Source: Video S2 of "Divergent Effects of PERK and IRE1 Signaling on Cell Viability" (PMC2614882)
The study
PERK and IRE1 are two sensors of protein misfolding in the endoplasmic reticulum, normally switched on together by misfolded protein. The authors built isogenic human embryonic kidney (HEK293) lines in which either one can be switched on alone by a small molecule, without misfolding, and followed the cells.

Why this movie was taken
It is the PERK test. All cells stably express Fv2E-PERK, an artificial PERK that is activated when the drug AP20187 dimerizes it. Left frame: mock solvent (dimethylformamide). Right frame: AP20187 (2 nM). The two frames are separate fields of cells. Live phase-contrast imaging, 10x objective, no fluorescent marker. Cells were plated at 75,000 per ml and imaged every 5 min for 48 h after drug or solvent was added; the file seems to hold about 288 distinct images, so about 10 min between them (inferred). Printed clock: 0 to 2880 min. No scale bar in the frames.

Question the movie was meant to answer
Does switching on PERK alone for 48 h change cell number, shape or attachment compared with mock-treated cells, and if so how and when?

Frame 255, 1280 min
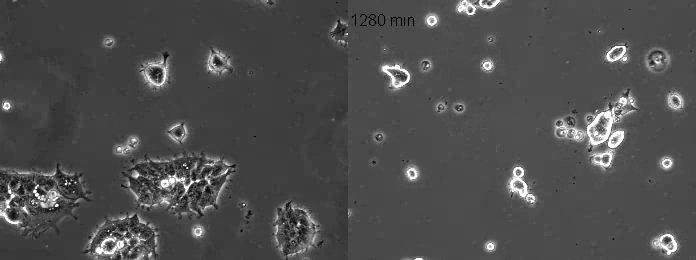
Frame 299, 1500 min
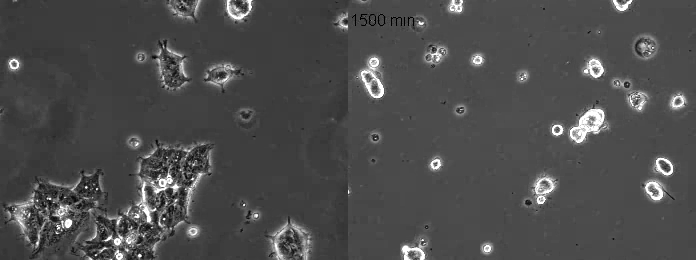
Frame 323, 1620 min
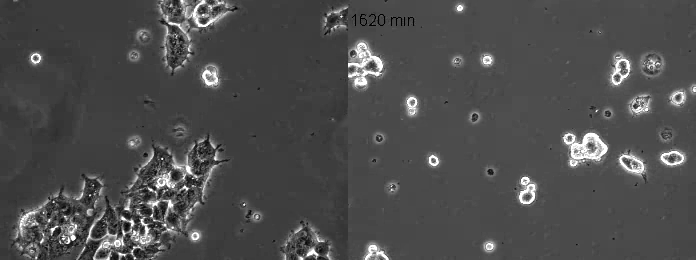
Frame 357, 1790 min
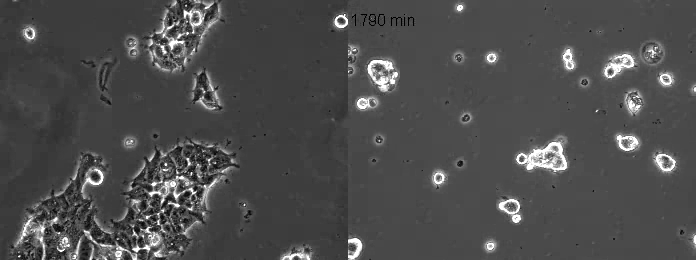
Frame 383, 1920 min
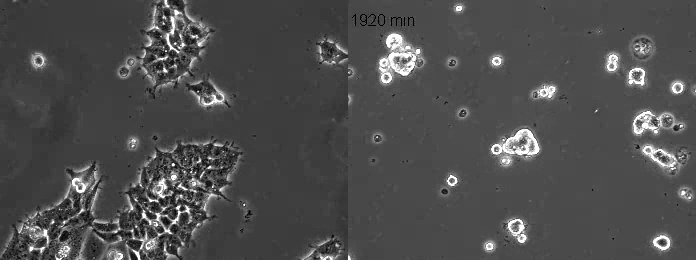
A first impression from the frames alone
One PERK-activated cell stays spread for roughly 11 h without clear division, so the spreading and growth defects may be separable. Frames: a phase-dark, pointed lobe is on the cluster at about 1155 min and extends further at 1235-1280. By 1320 min it is an isolated granular body with pointed corners. That body is angular and anchored in every sheet from 1320 to 1810 min, and is in a compact refractile mass by 1895. This is much longer than the 2600-2705 min spreading that the summary gives as the main exception. No rounding and cleavage is visible in that time. Inference: a cell that had simply lost Fv2E-PERK might be expected to spread and also proliferate. This one spreads without multiplying, so PERK output may limit growth at a lower threshold than it limits adhesion, or the cell may be partly adapted or slowly degenerating, as its granularity could suggest.

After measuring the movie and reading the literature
One spread cell did not divide for hours
One grainy cell in the PERK-activated field put out and pulled back anchored points for about 11 hours with no visible division, but that is shorter than one normal cell cycle and nothing measured PERK in it, so it does not show that growth and attachment are controlled separately.

Untestable here: whether growth and adhesion have different PERK thresholds. The movie has no PERK, ATF4 or cell-cycle signal and one dose.

What is seen. One body (1 of 1 named) in the AP20187 field is a real, continuous object. A dark pointed lobe draws out of the large cluster, lets go at frames 257-259 and continues as the granular isolated body, tracked without a break to frame 378. No mitotic ring or cleavage is seen, although division of a comparably small mock cell is plain.

"Spread for 11 h" is too strong. The body retracts on detaching and again near frames 280-288, and is mostly cornered only for about 5 h. Its brightness is within the range of the field. From about frame 326 it looks two-part and may carry debris. It then joins a clump.

Is the missing division unusual? Mock area doubles in 19.4 h, so about half of unsynchronised normal cells would not divide in 11 h (calculation). My direct comparison is weaker than I first wrote. Of three mock units tracked, only one, a spindle, is clearly a single cell, and for 6.9 h; one becomes a colony and one has two lobes. So the mock field shows that round and spread shapes alternate without drug, but not an 11 h undivided cell.

A second AP20187 cell, a spindle at the right edge, stays single for 18.8 h while alternating shape. Under the same calculation a normal cell would do so about 4% of the time. It goes against a purely ordinary reading and fits the block of proliferation that the paper reports, but it is one cell chosen after looking. Tunicamycin-treated groups also re-spread late without expanding.

The paper shows PERK signalling on in bulk at 24 and 48 h, falling cell number, PARP cleavage, and retraction and detachment. Its Fig. 3A 24 h panel appears to come from this field and to include the body, without comment. Transgene loss was found in six CHO clones at a higher dose and says little about this cell. Growth restraint by the same Fv2E-PERK tool, partly separable from death, is published in MCF10A cells.

Conclusion: one intermittently attached, probably stressed cell watched for less than one cycle. What remains is that two cells re-spread repeatedly without visible division; the cause is untested, and I give the separate-threshold reading 7%. The useful next step is to score every trackable cell in both fields with live ATF4 and cell-cycle reporters.

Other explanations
1. PERK blocks division while leaving some attachment (about 15%; a lower threshold for growth than adhesion is a narrower claim inside this). For: the spindle cell, 18.8 h without division while re-spreading. Against: attachment is intermittent, not spared; PERK output unmeasured; 1 cell.
2. Degenerating cell, or cell carrying debris, as the whole explanation (about 12%). For: granular, two-part look from frame 326, vesicle-filled spheres nearby. Against: makes and retracts processes to at least frame 366.
3. Transgene-low cell (about 5%). For: the paper reports Fv2E-PERK loss in proliferating lines. Against: that was 6 CHO clones selected for 10 days at 100 nM AP20187; this body did not multiply, and bulk Fv2E-PERK protein persists at 48 h (Fig. 1A), which does not settle single cells.
4. Missed division or swapped cell (under 3%): tracking excludes a swap over frames 263-378 and detachment is seen at full rate; division is visible at this resolution.

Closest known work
Nearest: PMC1910610 (opened, passages): Fv2E-PERK with 2 nM AP20187 in MCF10A; PERK limits proliferation in acini, inhibition does not prevent suspension-induced death, and activation also raises apoptosis. Same: tool, dose, growth restraint partly separable from death. Differs: 3D mammary culture, no live tracking of spreading. What is left as new: only that 2 AP20187-treated HEK293 cells re-spread repeatedly without visible division.
PMC2614882 (source, opened): same cells; population level.
PMC7250150 (opened, passages): PERK activator gives dose-dependent G1 arrest and apoptosis; no adhesion test.
PMC5207760 (opened, passages): states that acute PERK activation triggers apoptosis and arrest; melanoma.
PMC11665954 (abstract opening only): PERK loss weakens focal-adhesion maturation in glioblastoma cells.
Seven title-and-abstract searches found no paper tracking spreading against division under PERK activation; this is not proof of absence.

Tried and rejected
My earlier claim that two isolated mock cells stay undivided for 12 h is withdrawn after tracking; the mock spindle claim is cut from 11.7 h to 6.9 h tracked. The spindle tracker loses its cell at frame 248. Threshold tracking of the target merged with neighbours, replaced by template tracking. Template tracking of the AP20187 spindle stopped at the image edge at frame 119; nearest-object tracking was used, with 8 gaps and jumps over 8 px at frames 108-124, 138, 182, 191, 211 and 340, checked against fixed-window pictures. Duplicate frames: none. Drift over 4 frames mostly under 1 px, up to 3 px. The mock single unit used for brightness in a check is the two-lobed top-right unit, so it is a weak comparator. Its brightening at frames 314-330 is not counted as division.

